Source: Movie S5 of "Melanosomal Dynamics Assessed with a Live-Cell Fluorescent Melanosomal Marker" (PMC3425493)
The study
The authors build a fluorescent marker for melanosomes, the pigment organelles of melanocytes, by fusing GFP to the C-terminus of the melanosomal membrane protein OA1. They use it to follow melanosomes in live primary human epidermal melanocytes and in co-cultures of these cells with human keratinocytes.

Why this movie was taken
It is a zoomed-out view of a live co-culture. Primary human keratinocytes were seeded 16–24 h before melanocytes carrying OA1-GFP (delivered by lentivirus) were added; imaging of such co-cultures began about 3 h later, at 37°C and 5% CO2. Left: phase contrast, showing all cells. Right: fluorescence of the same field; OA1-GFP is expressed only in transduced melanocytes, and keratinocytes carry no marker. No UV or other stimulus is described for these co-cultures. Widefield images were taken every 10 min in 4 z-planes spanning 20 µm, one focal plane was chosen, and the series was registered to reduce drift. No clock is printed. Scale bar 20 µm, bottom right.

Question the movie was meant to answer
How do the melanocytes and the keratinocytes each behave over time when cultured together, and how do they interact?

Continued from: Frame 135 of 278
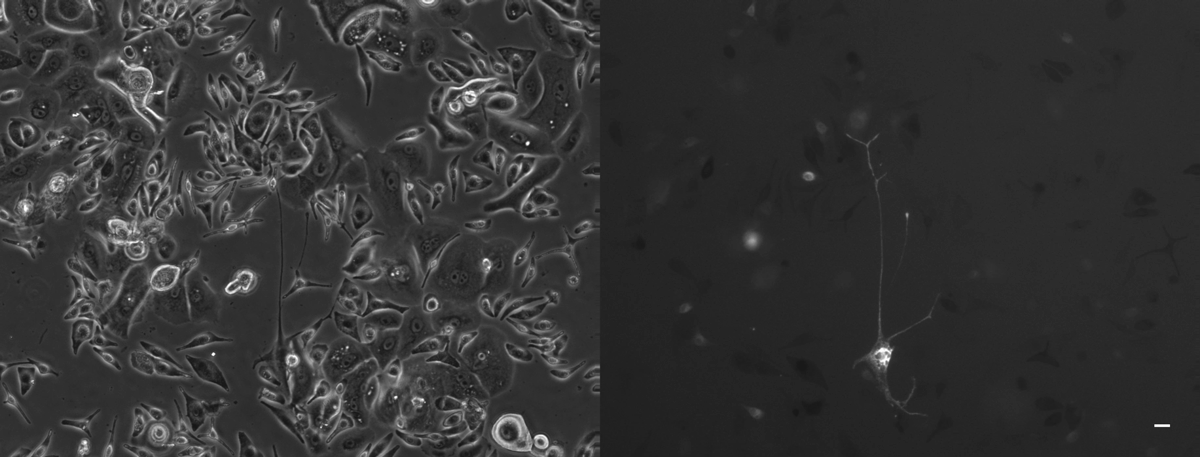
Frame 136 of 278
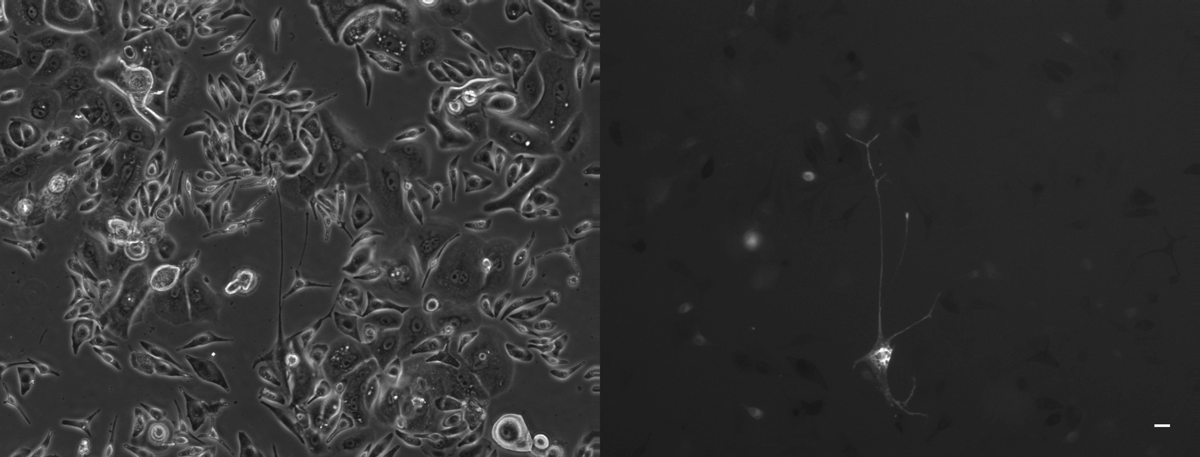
Neither cell type makes a clear move in these ten minutes. The OA1-GFP melanocyte keeps its soma patches, its forked long dendrite, the straightened spike with its angled tip and the branched opposite process. The spike's straightness therefore outlasts one interval, as expected if its tip is attached and under tension, although this is too short to test that idea. The shorter dendrite's distal part also keeps its compact clump, with no sign of recoil, fragmentation or uptake by keratinocytes.

The keratinocytes hold their arrangement. The re-adhered cell beside the long dendrite stays flattened, and the broad cell that drew in near the paired refractile bodies remains a bright-edged oval, neither detaching nor re-spreading.

The unlabelled cells, including a slender multi-armed one, lose some of their dark contrast together as the background falls and their outlines soften. A small focus or illumination change explains this better than any loss of pigment.

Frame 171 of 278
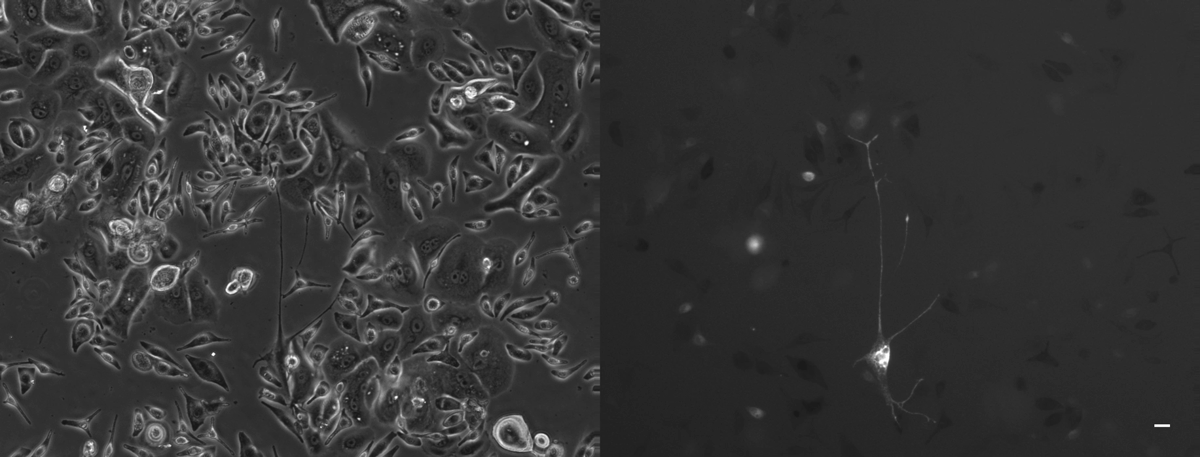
The OA1-GFP melanocyte keeps reworking its tips and soma over these 5.8 hours without moving its main axis. The spike near the long dendrite's base loses most of the bend at its tip while the tip stays at the compact unlabelled cell, so the bent twig was pulled into line rather than retracted. This supports tension against an attachment there. The opposite process extends its side branch into a longer, wavy arm and grows a further branch over the place where a lone punctum had lain, so that labelled membrane rejoins the melanocyte. In the soma, bright membranes regroup into a narrower, elongated mass around small unlabelled spaces, perhaps as the cell body contracts. The forked dendrite and the shorter dendrite's distal part persist. A faint thread from that part joins the longer dendrite in its lower third, with no visible uptake by keratinocytes.

The probable keratinocyte beside the paired refractile bodies rounds further within the first hour, stays oval for about four hours, then flattens partly and becomes lobed in the last half hour. The rounding lasts unusually long for ordinary mitosis, so transient loss of adhesion or a delayed, failing division are both possible. The other keratinocytes mostly reshape in place, leaving the gap open.

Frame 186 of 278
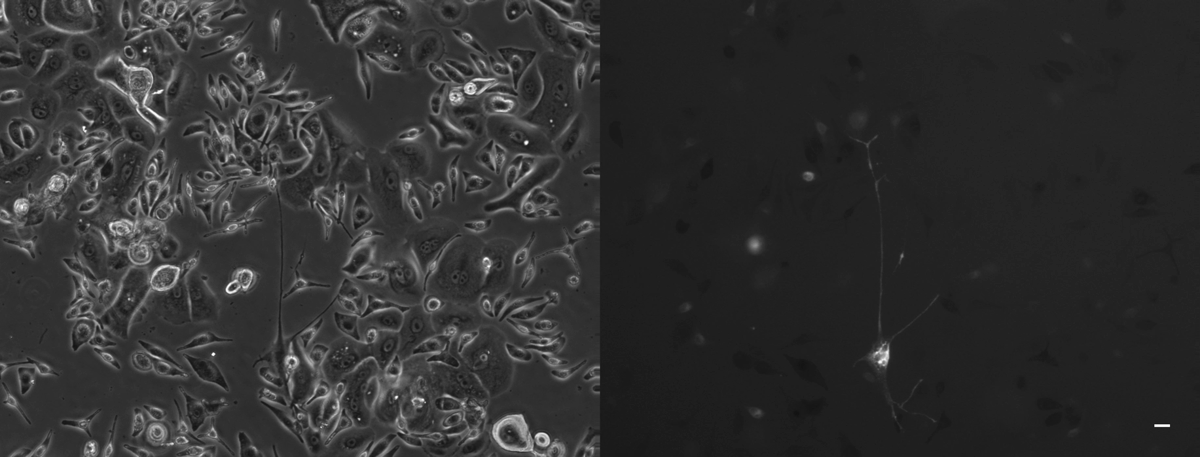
The shorter dendrite's remaining part finally gives way, from its distal end. Over these 2.5 hours its OA1-GFP clump travels about 50 µm toward the tapered end, with roughly 30 µm of that in the first 50 minutes and slower movement afterwards. The tapered end, near the unlabelled three-armed cell, stays roughly in place, so this part shortens by more than half and its strand in phase contrast shortens too. Loss of distal adhesion followed by retraction would explain this, with residual actomyosin contraction or elastic tension pulling membrane inward. The holding point is now proximal, most simply the thread to the longer dendrite, although contact with the three-armed cell could help.

The clump stays compact as it leaves, and only a very faint labelled trail marks its former path, perhaps a retraction fibre. Most of this membrane therefore withdraws from the keratinocytes instead of passing to them.

The melanocyte keeps its forked dendrite, straight spike and branched opposite process. The probable keratinocyte beside the paired refractile bodies continues to flatten with a lobed outline, supporting transient rounding over death.

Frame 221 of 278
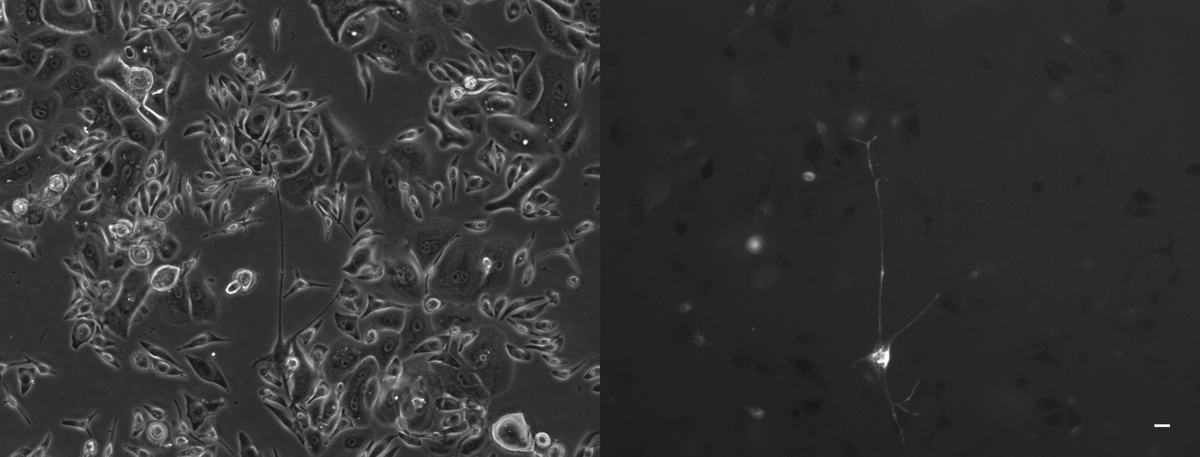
The shorter dendrite's remnant is drawn into the melanocyte's own long dendrite. The thread joining them brightens within the first hour and its junction climbs the long dendrite. The long dendrite then bends sharply toward the clump, which reaches it at about three hours, and by about five hours it is straight again, carrying the clump as a varicosity. The bend shows mechanical coupling under tension, probably from elastic recoil and actomyosin contraction, with the dendrite springing back once the side branch is absorbed. Because the thread was already there for many hours, this completes a slow zippering of the two dendrites more likely than the capture of a severed fragment; whether their membranes fused is unresolved. The three-armed cell stays in place. The labelled membrane is thus retained by the melanocyte.

On the opposite process, the wavy arm draws back behind a swollen tip in the first two hours, losing much of its length, while the downward branch lengthens. The spike and dendrite fork persist.

The probable keratinocyte beside the paired refractile bodies re-spreads into a flat cell containing bright granules, so its long rounding was not death. The other keratinocytes mostly reshape in place, and the gap stays open.

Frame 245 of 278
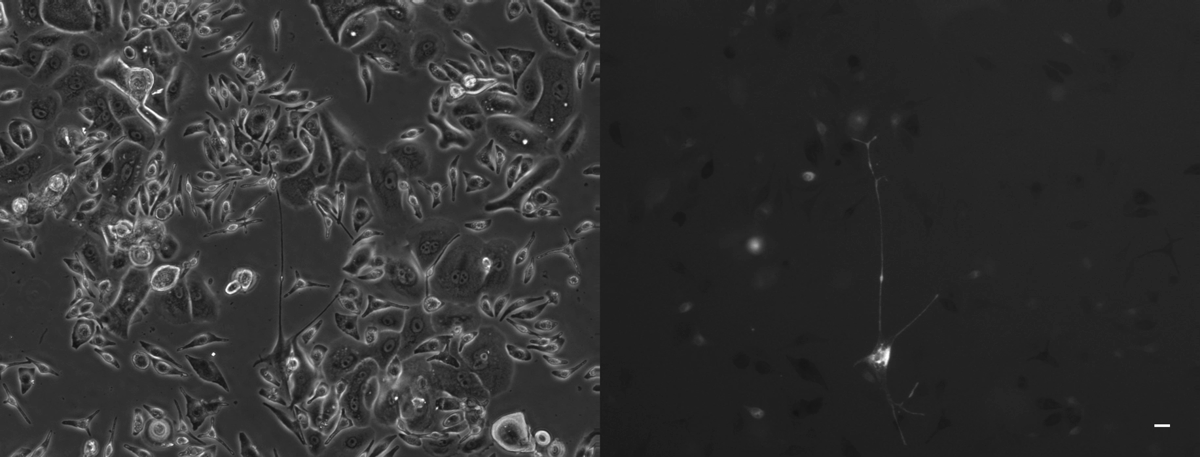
The melanocyte's main axis enters a quiet phase. Over these four hours, the OA1-GFP melanocyte keeps its soma patches, forked long dendrite and straight spike, while the absorbed side branch stays on the long dendrite as a compact varicosity. It creeps about 7 µm toward the soma and neither spreads out nor detaches. Had its membranes been freely available to fast microtubule motors, four hours should have been ample to disperse them, so they are probably still packed together or tethered. The straight dendrite suggests most of the earlier tension is gone.

The opposite process is less quiet. The OA1-GFP of its side branch gathers into a bright distal rod, and the link to the main shaft empties until no label joins them. This resembles the earlier emptying of the shorter dendrite's proximal stretch, so the link may survive as a thin, unlabelled thread.

The keratinocytes mostly hold position, and the gap stays open. The probable keratinocyte beside the paired refractile bodies remains flattened, with granules. No labelled material visibly enters keratinocytes.

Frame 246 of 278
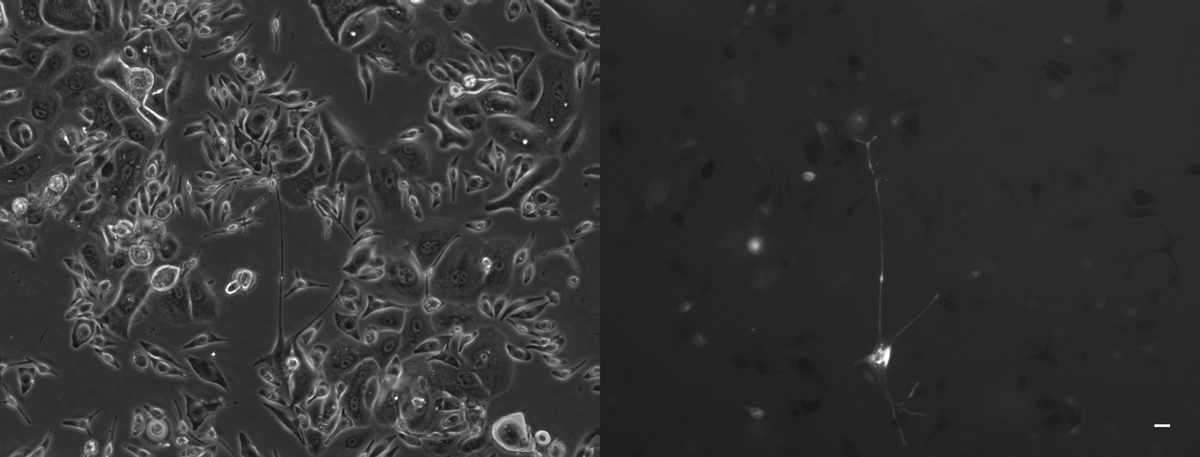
Neither the melanocyte nor the keratinocytes make a clear move in these ten minutes, so the quiet phase continues. The OA1-GFP melanocyte keeps its bright soma patches, forked long dendrite, straight spike and branched opposite process. The absorbed side branch is still a compact varicosity at the same place on the long dendrite, which fits packed or tethered membranes, although one interval adds little to the preceding four hours.

The bright rod on the opposite process's side branch also stays apart from the main shaft. The background rises and other thin branches look clearer, yet the link remains dark, so its loss of OA1-GFP is real and not just low illumination.

Unlabelled cells, including the slender multi-armed one, stand out darker together against this brighter background while phase contrast stays the same. Cells displacing faintly fluorescent medium explain this better than a sudden gain of melanin. No labelled material visibly enters keratinocytes.

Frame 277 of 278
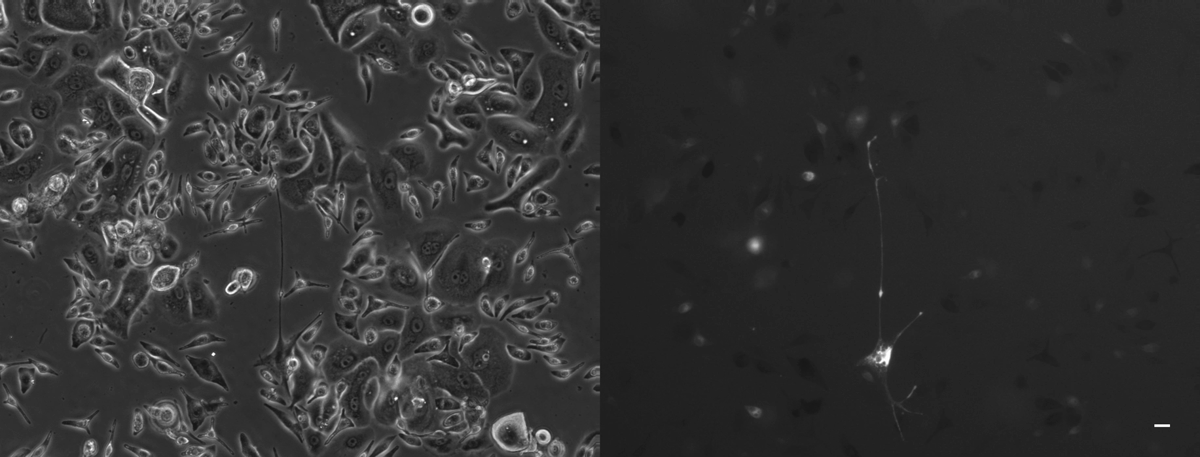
The quiet phase ends as the OA1-GFP melanocyte pulls in peripheral contacts. The straight spike stays at the compact unlabelled cell for nearly four hours, then comes away, recoiling about 14 µm in a single ten-minute step and about 30 µm by the end, more than a third of its length, behind a small bright tip. This abrupt recoil supports my earlier idea of a tip attachment under tension: adhesion probably failed and actomyosin or elastic tension drew membrane back. Earlier in the interval, the long dendrite loses one arm of its terminal fork and its tip swells, yet it stays straight and anchored.

The absorbed side branch is still a compact varicosity but moves about 20 µm toward the soma, mostly in the last three hours. That weakens my suggestion of tethering; slow retrograde transport or membrane flow is likelier. The labelled rod beyond the opposite process stays compact and separate.

No labelled material visibly enters keratinocytes, which mostly hold position around the gap. A round refractile cell enters at the field's edge, probably loosely attached. The probable keratinocyte beside the paired bodies stays flat, with a few bright granules.

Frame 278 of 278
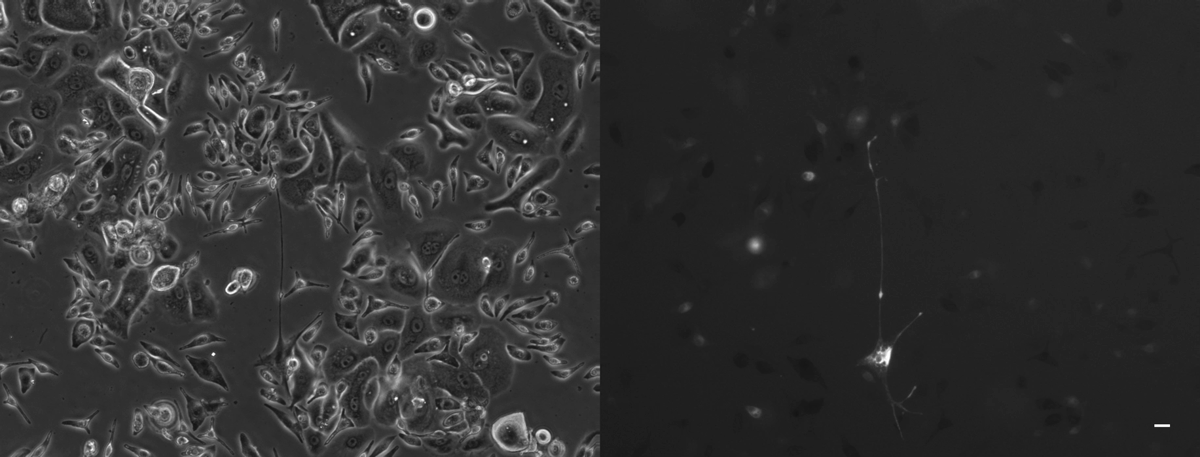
Neither the melanocyte nor the attached keratinocytes make a clear move in this last ten minutes. The OA1-GFP melanocyte's shortened spike keeps its length, so its recoil has paused or become too slow to see in one interval. The varicosity on the long dendrite also holds its place within about a micrometre, which is still compatible with slow inward transport. The round refractile cell at the field's edge shifts by only a few micrometres, as a loosely attached cell might. Unlabelled cells lose a little dark contrast as the background falls, which is not pigment loss.

The series ends with the melanocyte's soma essentially where it began and its contacts remodelled by extension, retraction and absorption of a side branch, while most keratinocytes reshaped locally and left the gap open. A lone OA1-GFP punctum still lies among the keratinocytes where a side branch of the long dendrite faded many hours earlier. It may be material left behind, so transfer remains possible but was not clearly shown at this magnification.

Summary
In this unit, a melanocyte carries melanosomes into dendrites that contact keratinocytes. OA1-GFP marks its melanosomal and some late endosomal and lysosomal membranes. The one strongly labelled melanocyte kept its soma in place for about 46 h while rebuilding its arbor. Between about 11 and 16 h, its lateral process snapped back, a new spike more than doubled in length, and the shorter dendrite's proximal stretch emptied of label. The distal part stayed linked by a faint thread that ran onto the longer dendrite and met it progressively farther from the soma. From 28 to 31 h its distal clump retracted about 50 µm; by about 36 h the longer dendrite had absorbed it as a varicosity, which later crept toward the soma. The spike's tip stayed at one unlabelled cell for about a day, then recoiled at about 45 h, and the long dendrite lost one fork arm. Adhesion, actomyosin tension and microtubule support probably explain this, but none was labelled. Most keratinocytes reshaped locally. Several cells rounded and re-spread; one pinched at about 8 h but spread as one cell, so its cytokinesis probably failed. The gap stayed open.

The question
The movie answers this partly. The melanocyte stays put and holds one dendrite among keratinocytes throughout (frames 1–278), while shorter processes extend, probe and retract (frames 67–116, 192–202, 270–277). Probable keratinocytes mostly jostle in place, with occasional rounding and re-spreading (frames 32–67, 103–135, 125–221) and no collective gap closure. Their interaction appears as long-lasting apparent contact, and the spike's recoil suggests that some contacts bear tension.

Transfer is not settled. The authors' closer view of this same cell (Movie S4) is titled as showing melanosome transfer. In both views small OA1-GFP puncta are left apart at the shorter dendrite's tip (frames 60–100), and here another persists for more than a day beside the longer dendrite. No punctum is clearly inside a keratinocyte, and one that strayed 40 µm returned to the melanocyte (frames 99–105). A dark granular patch grows over the broad keratinocyte at that tip. It could be received pigment, but it withdraws when the slender neighbour rounds and returns when that cell re-spreads, which favours that neighbour's lamella. The widespread specks at frames 5 and 31 are optical. Only one melanocyte is clearly labelled, sampling is slow, and there is no melanocyte-free control, so mutual influence remains untested.

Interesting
First, the shorter dendrite is absorbed by its sister (frames 74–221): a faint thread joins them, its junction climbs, and the longer dendrite bends before taking up the clump. In cultured olfactory axons, shaft zippering reflects adhesion competing with tension [PMC5478281]; melanocyte dendrites may do the same and so conserve membrane. I am fairly confident of zippering and mechanical coupling, but not of membrane fusion. Faster imaging with a membrane dye, photobleaching of a cytosolic marker across the junction, or electron microscopy could test this.

Second, labelled membrane repeatedly packs into compact bodies while the process behind it empties: the shorter dendrite's clump, then a rod on the opposite process's side branch (frames 221–277). The clump, as a varicosity, stays compact for hours before moving about 20 µm inward. Whether dynein carries it, membrane flow does, or its organelles are being degraded is unknown. Colocalisation with melanosomal and lysosomal markers, plus dynein inhibition, would help.

Third, a small fluorescent particle beside the melanocyte drifts about 140 µm in seven hours and comes to rest on bare substrate (frames 1–42). It is dark in phase contrast, so it could be a shed pigmented fragment; human melanocytes are reported to secrete melanosome clusters from their dendrites [PMC7461560]. Debris is as likely. Melanin and membrane markers imaged faster could decide, and would also test the puncta left at dendrite tips.

